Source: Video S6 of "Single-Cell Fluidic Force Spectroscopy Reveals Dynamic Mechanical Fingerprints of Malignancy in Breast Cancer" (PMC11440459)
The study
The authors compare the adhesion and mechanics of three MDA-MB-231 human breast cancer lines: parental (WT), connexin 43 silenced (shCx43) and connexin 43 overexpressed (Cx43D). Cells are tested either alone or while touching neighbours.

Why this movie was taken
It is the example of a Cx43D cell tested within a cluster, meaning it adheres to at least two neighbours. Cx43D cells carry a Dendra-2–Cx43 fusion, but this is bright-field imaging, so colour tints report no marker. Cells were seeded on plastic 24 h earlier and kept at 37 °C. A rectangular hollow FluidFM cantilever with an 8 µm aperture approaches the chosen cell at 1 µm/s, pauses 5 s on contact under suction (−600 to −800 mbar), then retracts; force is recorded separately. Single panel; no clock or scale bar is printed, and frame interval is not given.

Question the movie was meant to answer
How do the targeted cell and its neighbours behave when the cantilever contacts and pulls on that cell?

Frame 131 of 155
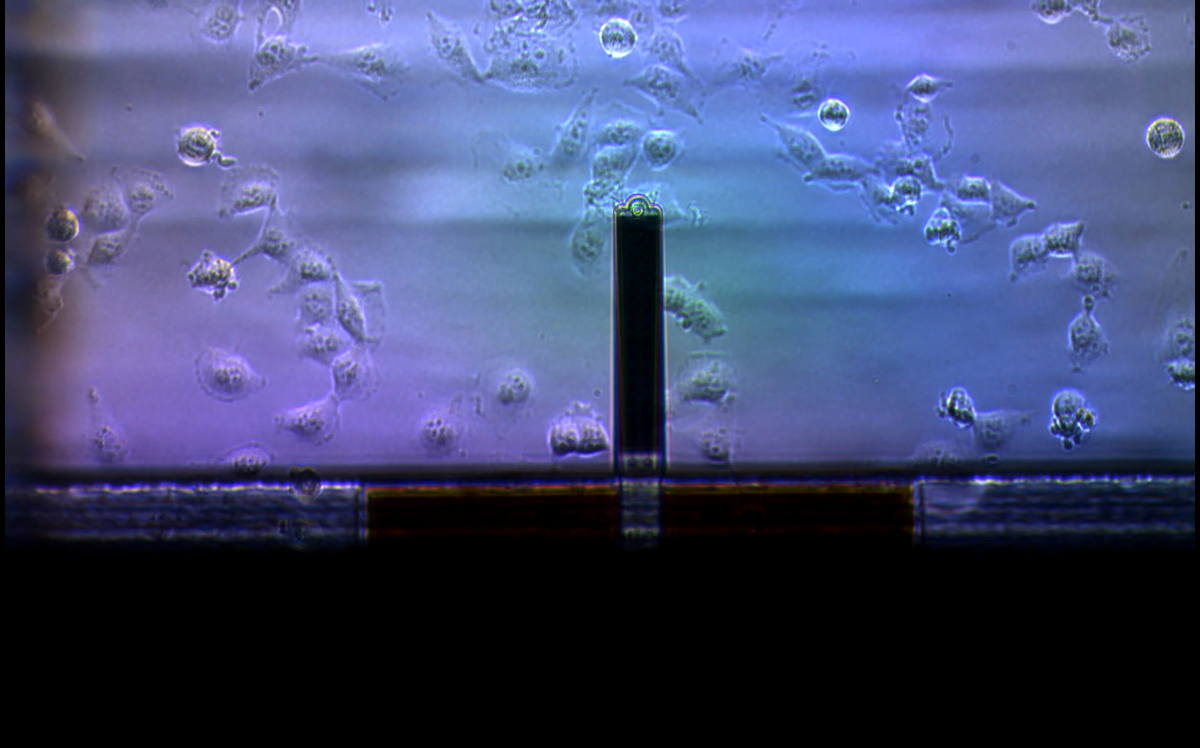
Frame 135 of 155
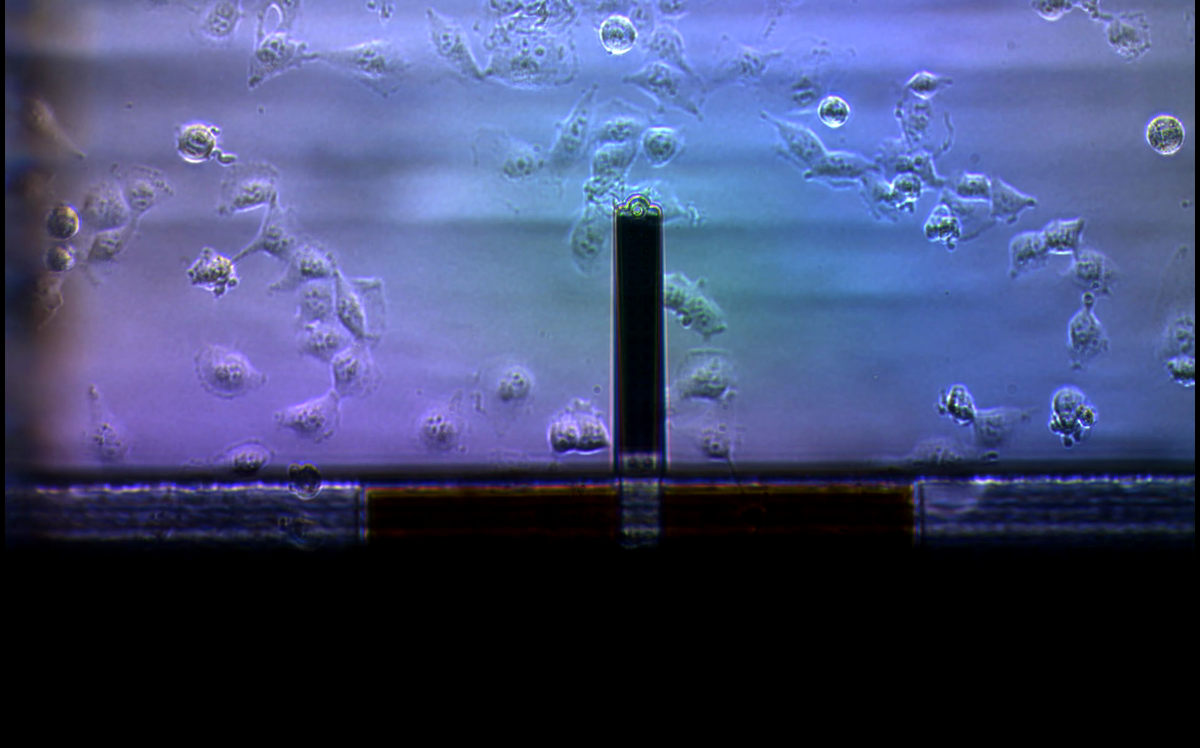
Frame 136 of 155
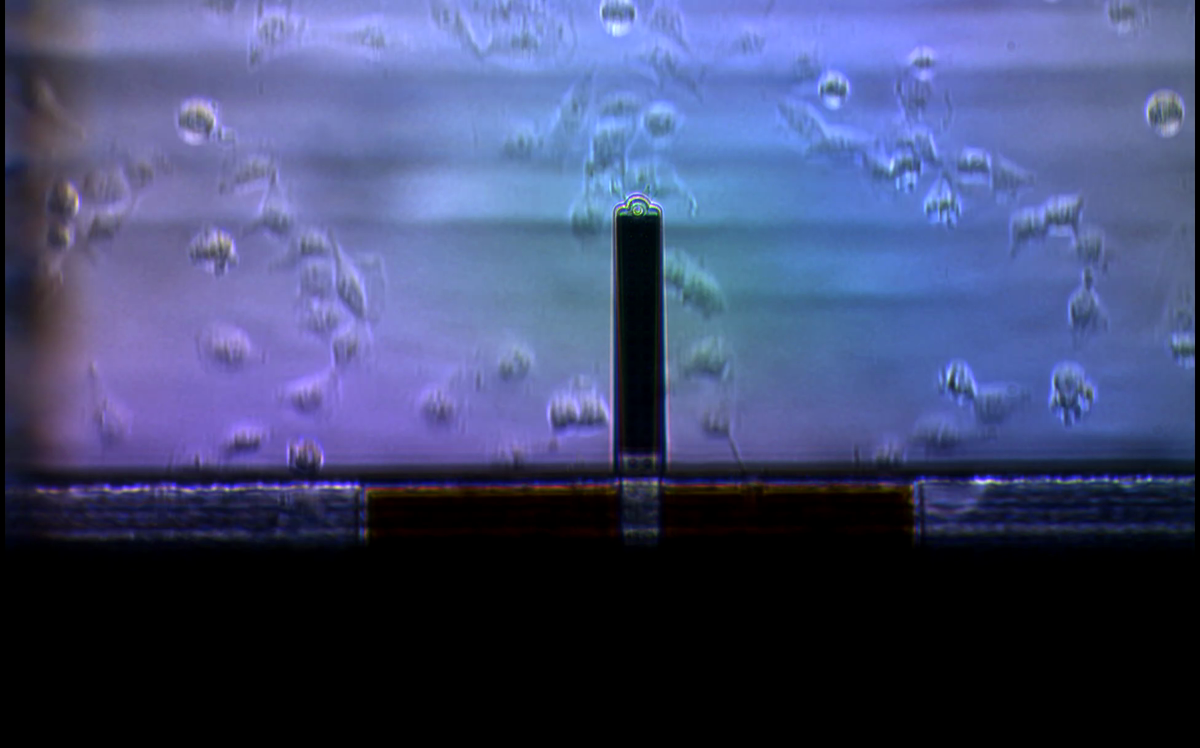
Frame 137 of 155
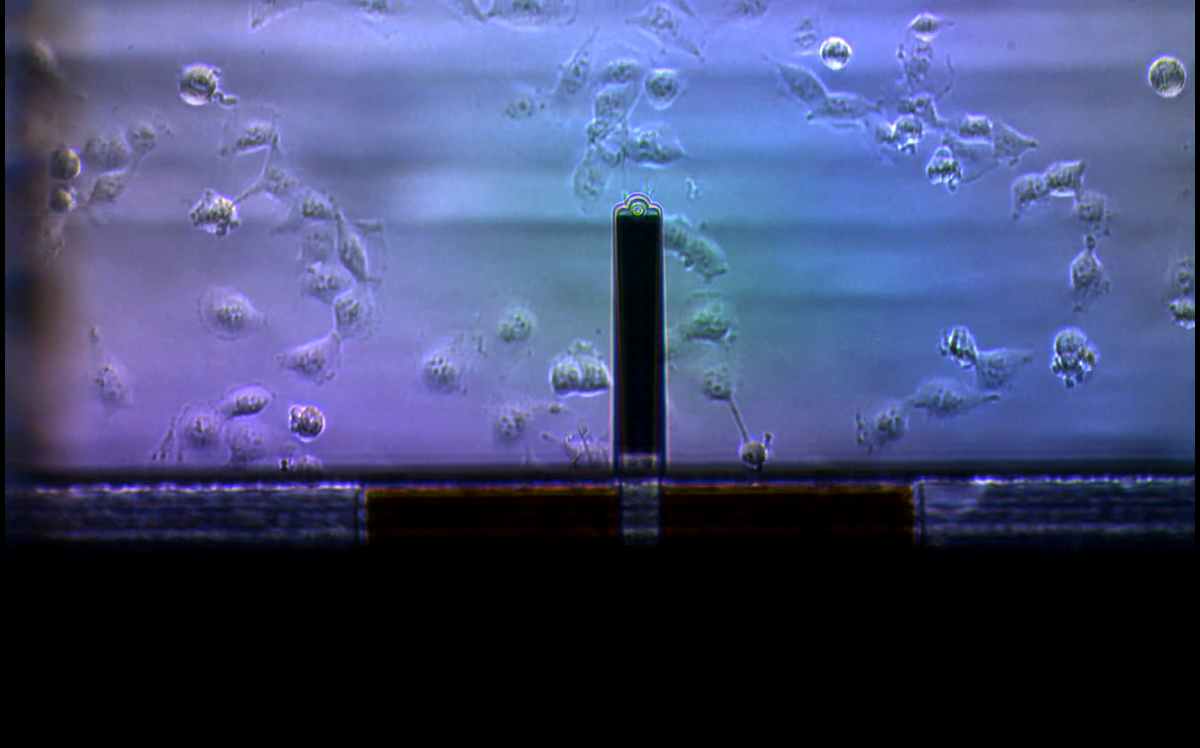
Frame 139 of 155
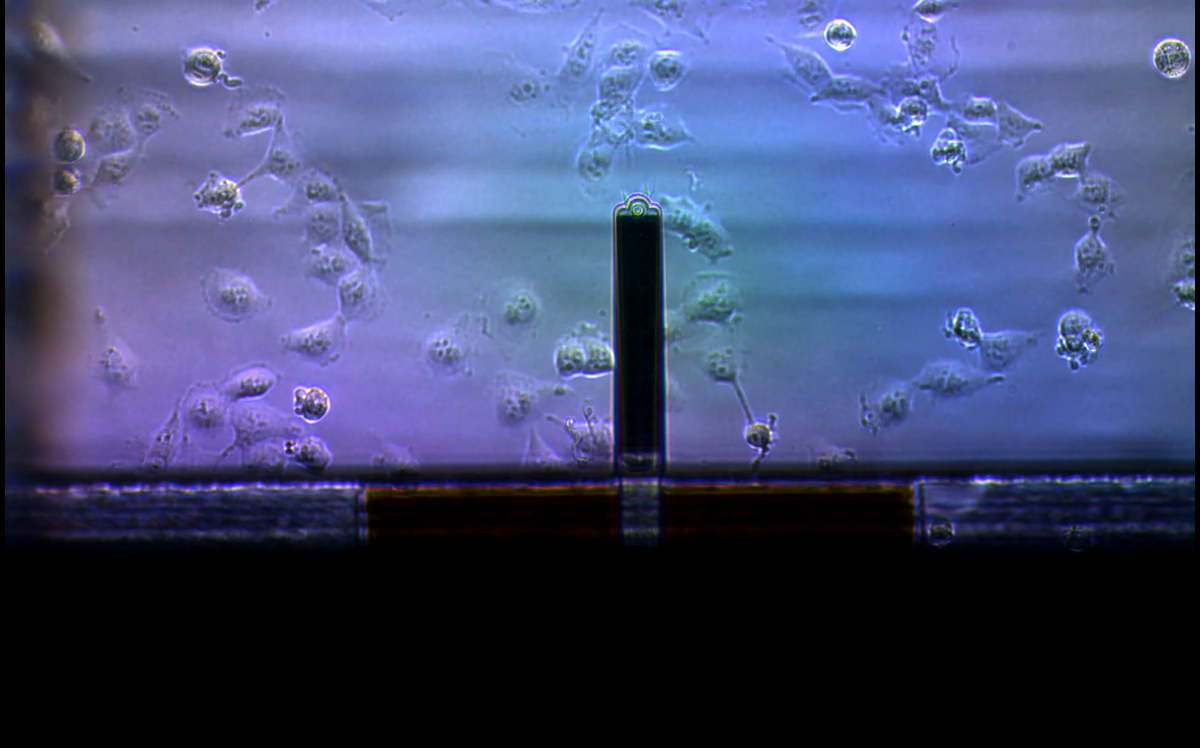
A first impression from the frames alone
The target is missing from its site, but no whole cell body protrudes at the aperture. Seen: the granular cell is absent from its site from 131, yet after 137 the tip again looks much like the open ring of the first frames, with only fine strands at its shoulders. Inference: a whole cell held by suction at an aperture so near the tip might be expected to protrude past the edge. The cell may be hidden beneath the opaque beam, partly aspirated, torn so that only membrane and cortex remain, or dropped between 131 and 137. If torn or aspirated, the peak force would measure cell rupture rather than adhesion.

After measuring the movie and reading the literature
Plucked cell leaves its fate hidden at probe
The one targeted breast cancer cell leaves its place and the probe's aperture then holds material, but no whole rounded cell sticks out past the tip, and this movie cannot tell a cell drawn partly inside or hidden under the beam from one that was torn.

What cannot be tested comes first: brightfield over an opaque beam does not show whether the pulled cell's membrane is intact, and no ejection, dye or refocusing was filmed. The count is one pull.

What is seen. Registered on its neighbours, the granular target is present through frame 30 and absent in 137-155. In a box clear of the lower neighbour, texture falls from 72-74 to 18-25, while the lower neighbour stays high (65-86) and plastic stays at 5-9. The body has gone, but the site is rougher than plastic, with a faint outline and a small ring remnant. Frame 131 only uncovers the site; the aperture brightens at 94-112, the likelier lift-off (inferred).

The tip carries only strands at its shoulders. It does not return to the open ring: the nose differs from frame 5 by 0.16, against 0.007 between empty-tip frames, and the aperture is textured to frame 155. Focus may contribute; symmetry supports this only weakly.

Should a whole cell protrude? Pillars repeat every 14.5-15 px; with the published 10 um spacing that is about 0.68 um per pixel. The nose edge lies 11-14 px from the aperture centre. Rounded cells here have radii of 13-18 px, and suspended Cx43D cells average about 22 um across. A centred, unaspirated average sphere should show by 2-5 px. None does. This counts against a simply hanging whole cell and gives the first reader's expectation some weight. A small, offset, flattened or partly aspirated cell still fits.

All five sister movies also end without a whole body beyond the tip, as do the published panels. Fig. S3 draws an intact single cell larger than the tip after detachment, which the movies do not show. With one movie per condition nothing follows about Cx43 or clusters.

I favour most of the body being carried at and partly inside the aperture (about 70%), with a substantial tear at about 20%. Suction was -600 to -800 mbar, and residue also accompanies ordinary peeling.

The source reports multiple rupture events; I found no integrity check in the passages read. The nearest paper opened, Sancho 2017, used the same aperture and similar suction and says cells could not be recovered; a later protocol checks leftover anchoring points and cargo fluorescence. Only this example's description is new.

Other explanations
1. Torn, a substantial part left or lost: about 20%. For: no protrusion despite the geometry, site texture 2-4 times plastic, ring remnant, suction -600 to -800 mbar. Against: the granular body is gone; small residue and fibres also follow ordinary peeling; neighbour halos may add texture. 
2. Fully swallowed into the channel: about 6%. For: no protrusion, strong suction. Against: aperture stays textured and strands stay outside; interior not visible. 
3. Dropped between 131 and 137: about 3%. Against: aperture texture persists; no loose cell noticed. 
4. Target still on the plastic: about 1%. Against: registration. 
5. Aperture change is only focus or pressure optics: not exclusive of the others. For: symmetry also varied 0.79-0.91 during contact and no empty-tip focal series exists. Against: irregular granular pattern persisting to 155.

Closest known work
Nearest: PMC5385528 (opened, passages), Sancho 2017: 8 um aperture, 2 N/m, 800 mbar, individual and monolayer cells, multiple rupture events; takes these as progressive detachment although 'cells could not be recovered afterwards'. Same method and same open question; differs in cell type and does not describe the tip after the pull in what I read. 
PMC12996985 (opened): -700 mbar, 8 um; instructs users to check detached protrusions and leftover anchoring points, shows one, and confirms cargo by fluorescence. Same strands; differs in fibroblasts on a monolayer. 
PMC3527581 (opened, passages): 8 um probe, HeLa, multiple detachment events or tethers; aspiration up to 3.5 uN sets the limit. 
PMC9095720 (opened): same procedure at -500 mbar. PMC6635487 (opened): 10 um pillar spacing, cap size follows aperture. PMC6952389, PMC10103301: listing only. 
Left as new: only a pixel description of this example; no new principle.

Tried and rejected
My first scale used a recalled 36 um beam width and predicted 0-3 um of protrusion; replaced by the pillar scale, which went against my reading. First site box overlapped the lower neighbour and was replaced by a strict box; first plastic box hit the beam. Full-cluster matching after 136 and the 'banana' anchor failed; upper-left neighbour anchor used (0.77-0.92) and checked by eye. Mirror symmetry is supporting only: it fell to 0.79-0.85 at times during contact too. Pixel count ahead of the tip at 145-155 contaminated. First tip montage crashed and was redone. No identical consecutive frames.

